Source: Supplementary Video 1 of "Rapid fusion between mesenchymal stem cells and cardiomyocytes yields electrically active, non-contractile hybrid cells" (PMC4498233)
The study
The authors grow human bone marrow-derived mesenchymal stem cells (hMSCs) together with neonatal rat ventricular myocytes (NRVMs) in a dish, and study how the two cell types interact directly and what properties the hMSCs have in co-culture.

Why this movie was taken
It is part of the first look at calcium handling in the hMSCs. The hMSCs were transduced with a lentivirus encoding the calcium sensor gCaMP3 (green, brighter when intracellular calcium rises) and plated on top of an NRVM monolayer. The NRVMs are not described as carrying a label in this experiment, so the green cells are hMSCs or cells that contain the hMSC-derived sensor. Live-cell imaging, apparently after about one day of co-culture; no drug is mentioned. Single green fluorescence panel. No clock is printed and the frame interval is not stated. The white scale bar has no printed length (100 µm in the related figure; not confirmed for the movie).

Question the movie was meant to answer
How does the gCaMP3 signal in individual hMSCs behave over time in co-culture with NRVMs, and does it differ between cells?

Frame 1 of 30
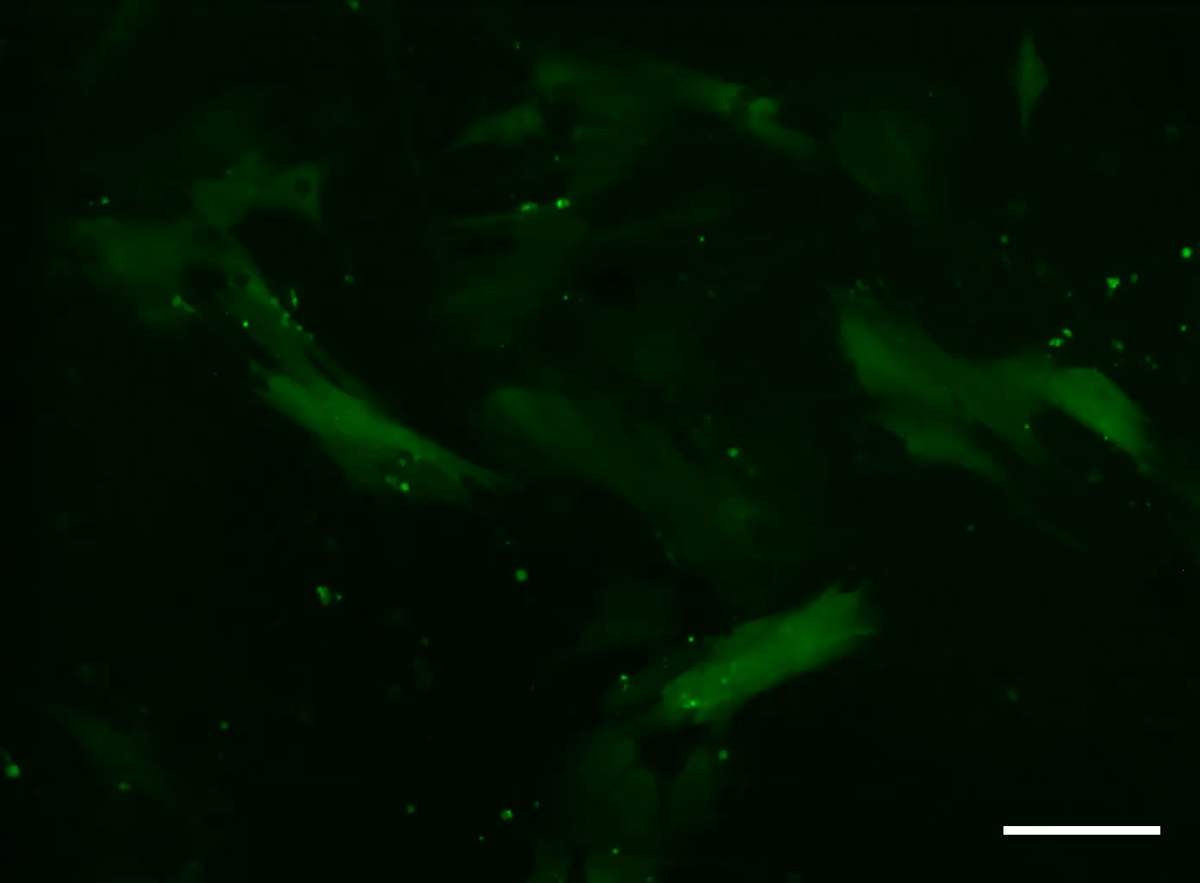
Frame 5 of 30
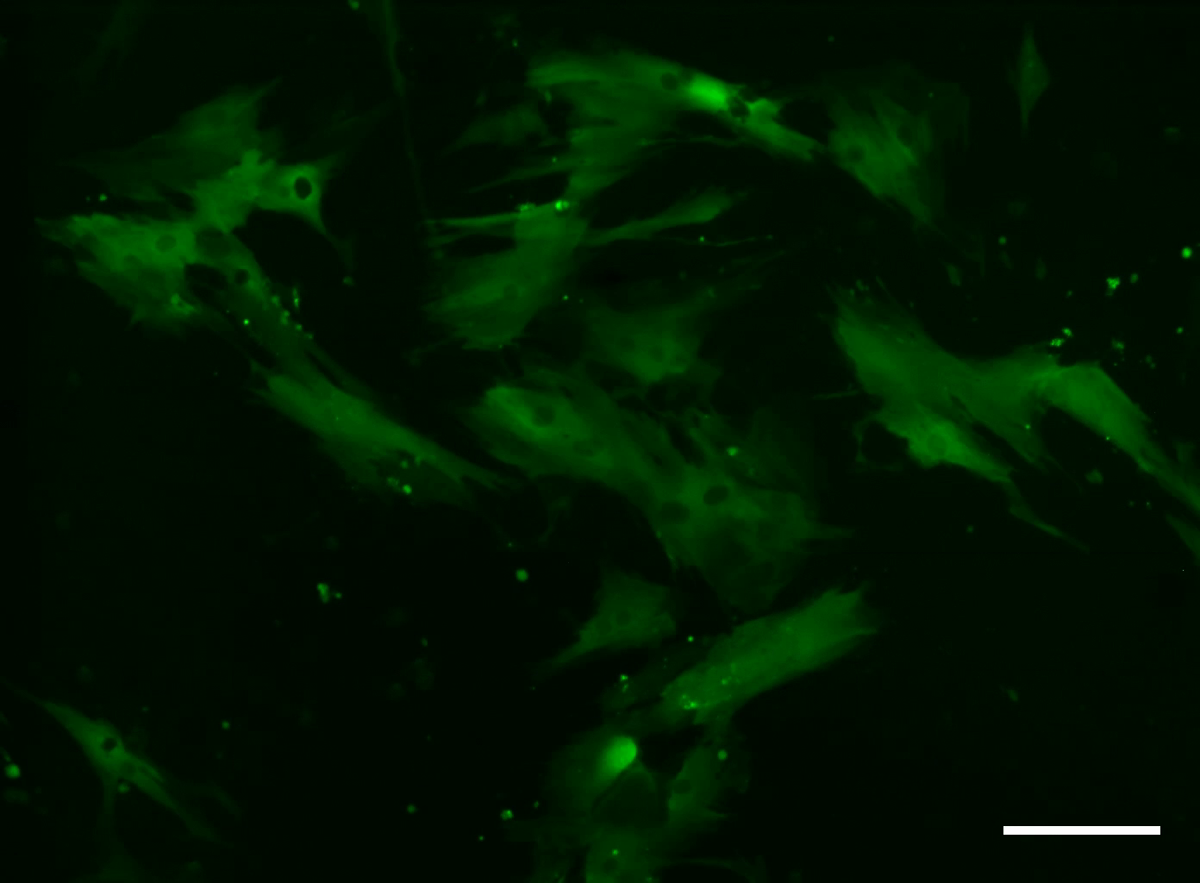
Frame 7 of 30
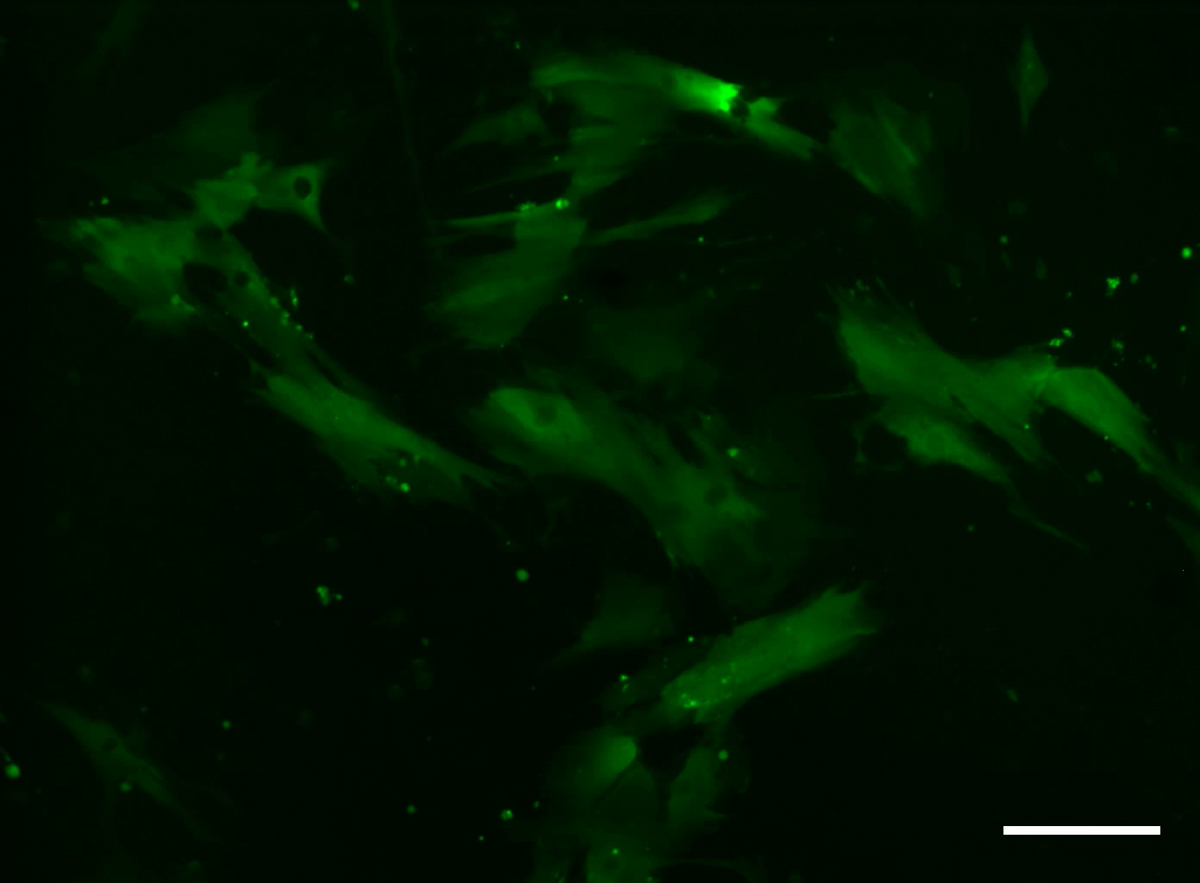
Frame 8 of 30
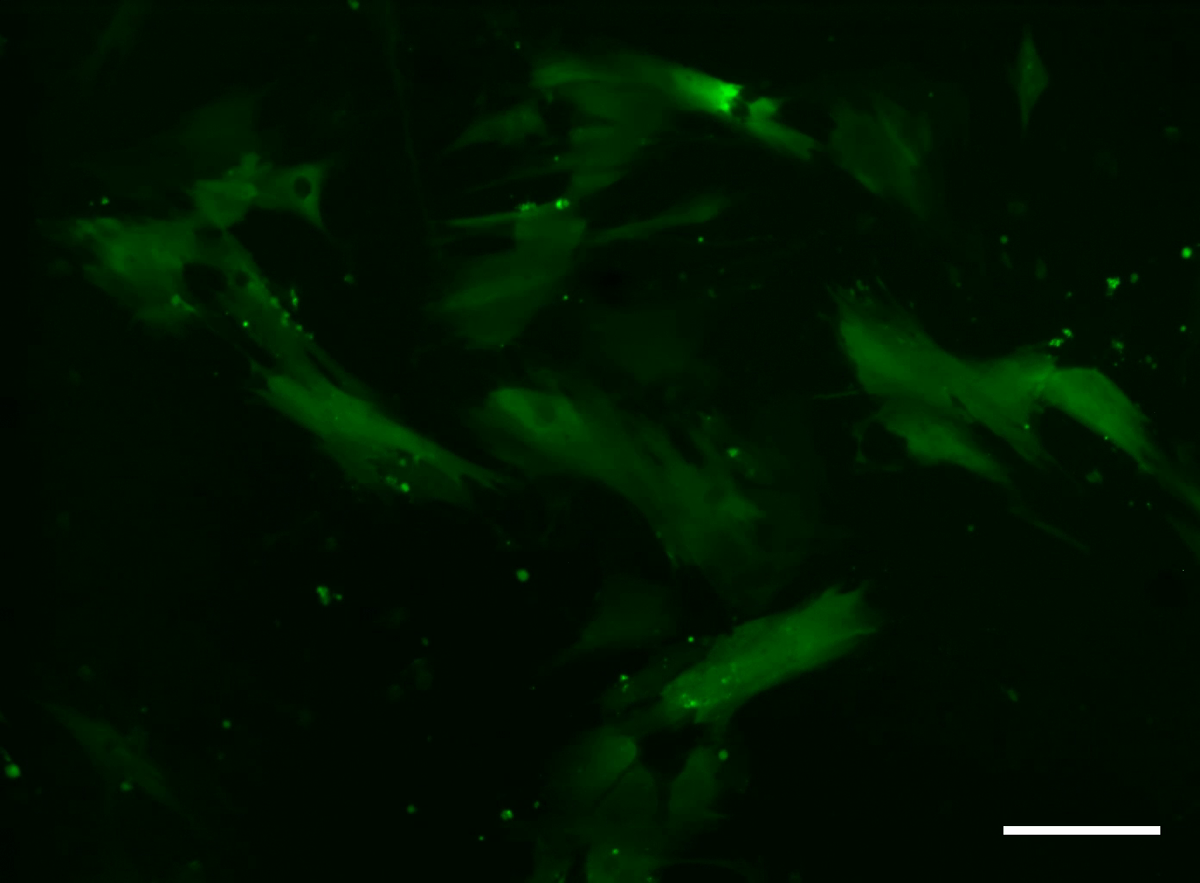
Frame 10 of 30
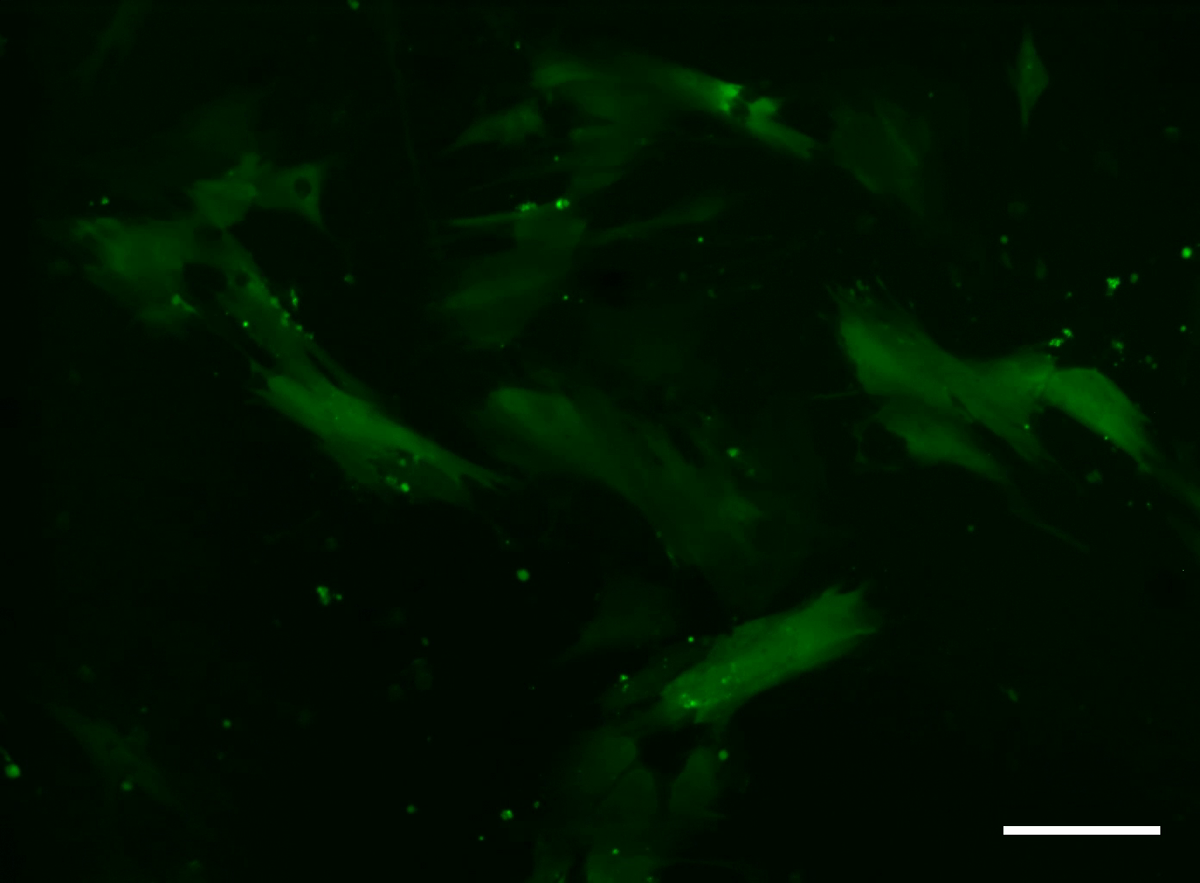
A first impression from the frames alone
Calcium signal climbs in a staircase in some cells while fast cells reset between the same beats. Seen (earlier notes): the signal before the four rises was about 1, 1.4, 1.9 and 2.1 times the start, and it remained more than 2.5 times the start at the end, whereas the faint cell reset each time. Inference: these cells receive the beat but clear calcium too slowly for the rate, as expected of an excitable but poorly pumping hybrid, a coupled hMSC, or a sensor-buffered cell. The steps shrink (0.4, 0.5, 0.2), so the signal may be approaching a plateau.

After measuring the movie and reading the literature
Slow-clearing cells stack calcium from beat to beat
Over four beats, most beating cells in one movie failed to clear calcium fully before the next beat; the slower a cell cleared it the more its signal climbed, at least doubling in two of 17 measured spots, while two fast spots fully reset.

What cannot be tested comes first: this movie has no pacing, no ratiometric dye, no pump or exchanger block and no label for fused cells. Why some cells are slow therefore stays open.

What is seen is solid. Seventeen regions beat together on four shared beats. In the large right-hand cell the signal before each beat rises to about 1.3, 2.0 and 2.3 times its start and ends near three times. One other spot also at least doubles. Six of 17 regions exceed 1.5 times, 15 of 17 climb by more than 5%, and only two reset fully. The first reader's numbers hold, but the picture of stacking cells beside resetting cells does not: the climb is graded, and the small touching cell climbs too. A non-beating cell stays flat, there is no drift or saturation, and undoing a display gamma changes the ratios, not the pattern.

The best account is summation after a pause. Beats come every 7-8 frames, while signals decay over about 1 frame in the fastest regions and 5-8 in the large cell. How much a region recovers after the last beat predicts how far it had climbed after the first (rank correlation -0.67, n=17), a test using separate frames. Fifteen of 17 regions begin lower than they ever return to, which suggests the recording opens after a gap; compression nearly freezes the first three frames, so this is inferred from level alone.

Several measurements go against the simplest form. A single decaying pool underestimates the climb in 13 of 17 regions, by about 1.5-fold, and decay lengthens between beats in 11 of 17. A second slow phase, continued entry or a non-linear sensor is needed. Slower regions are also brighter at rest (0.78), so sensor buffering is as likely as weak pumping in a hybrid; a dim slow region and a bright region that barely climbs argue against buffering alone. Passive filling is less likely because the rise appears along the whole large cell at once.

No other movie is a fair repeat: Video 4 shows flat troughs but no pause, and Video 3 holds one beat.

The paper points an arrow at this very cell in Figure 2A, and Figure 2D plots summation of close beats in another flashing cell, without comment. Supplementary Fig. S1 holds no kinetics. Rate-dependent diastolic build-up is established in rat myocytes (PMC5556151). What is left is modest: a graded spread of clearance in one co-culture movie, cause unknown.

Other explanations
1. Sensor buffering or sensor kinetics as the cause of slowness (about 35%, no less likely than weak pumps). For: slower regions are brighter at rest (rank correlation 0.78, p=0.0002, n=17); GCaMP3 decays at 222 ms against 71 ms for a fast variant in neonatal rat myocytes (PMC4630588). Against: region (700,770) is dim (14) yet slow (4.9 frames) and climbs to 1.80; the brightest beating region (57) climbs only to 1.24; the small cell (33) decays in 2.4 frames. Resting brightness mixes calcium with sensor amount, so the correlation cannot separate the two.
2. Passive filling of an unfused coupled hMSC from a neighbour (about 15%). For: Video 3 shows slow local filling. Against: along the large cell 77-89% of the first rise is present at frame 5 at every position, with no travelling delay; frame interval is unknown, so fast spread is not excluded.
3. Sustained extra entry or store loading (about 15%). For: raised floor, lengthening decay, model underestimates. Against: not separable from slow clearance in four beats.
4. Drift, focus, lamp, bleaching, saturation (<3%): excluded by the steady cell, debris, registration and pixel maxima.
5. Bleed-through into the small cell: possible for that cell only.

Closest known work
PMC5556151 (opened, passages) is nearest: in rat ventricular myocytes faster stimulation raises diastolic calcium, more so when the store is impaired by caffeine, ryanodine or thapsigargin, and calcium falls when stimulation stops. Same: rate-dependent build-up. Differs: isolated cells, Fluo-3, controlled pacing, no hMSCs.
PMC4498233 (source, opened): Figure 2D shows summation of close beats in one flashing cell, uncommented.
PMC4630588 (opened, passages): GCaMP3 slows and integrates calcium signals in neonatal rat myocytes; supports the sensor rival.
PMC8762340, PMC3596315, PMC11434618: search listings only, not opened.
Left as new: only the graded spread of climb among 17 regions of one hMSC-myocyte co-culture movie. Eight searches (open titles and abstracts only) listed no paper reporting it.

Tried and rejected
Lamp, focus, drift, bleaching, saturation. Display gamma as the cause of the climb. A calcium front from the contact point in the large cell: retained signal after beat 1 looked highest there, but retained fraction (0.39-0.56) and upstroke timing are similar along the cell. A strict split into stacking and resetting cells: rejected, 13 of 17 regions lie in between. A pure one-pool model as a full account: rejected, low in 13 of 17. Frames 12, 19 and 26 as troughs: frame 19 already holds the next rise in some cells, so minima were used. Video 4 as a negative control: dropped, since it has no pause.

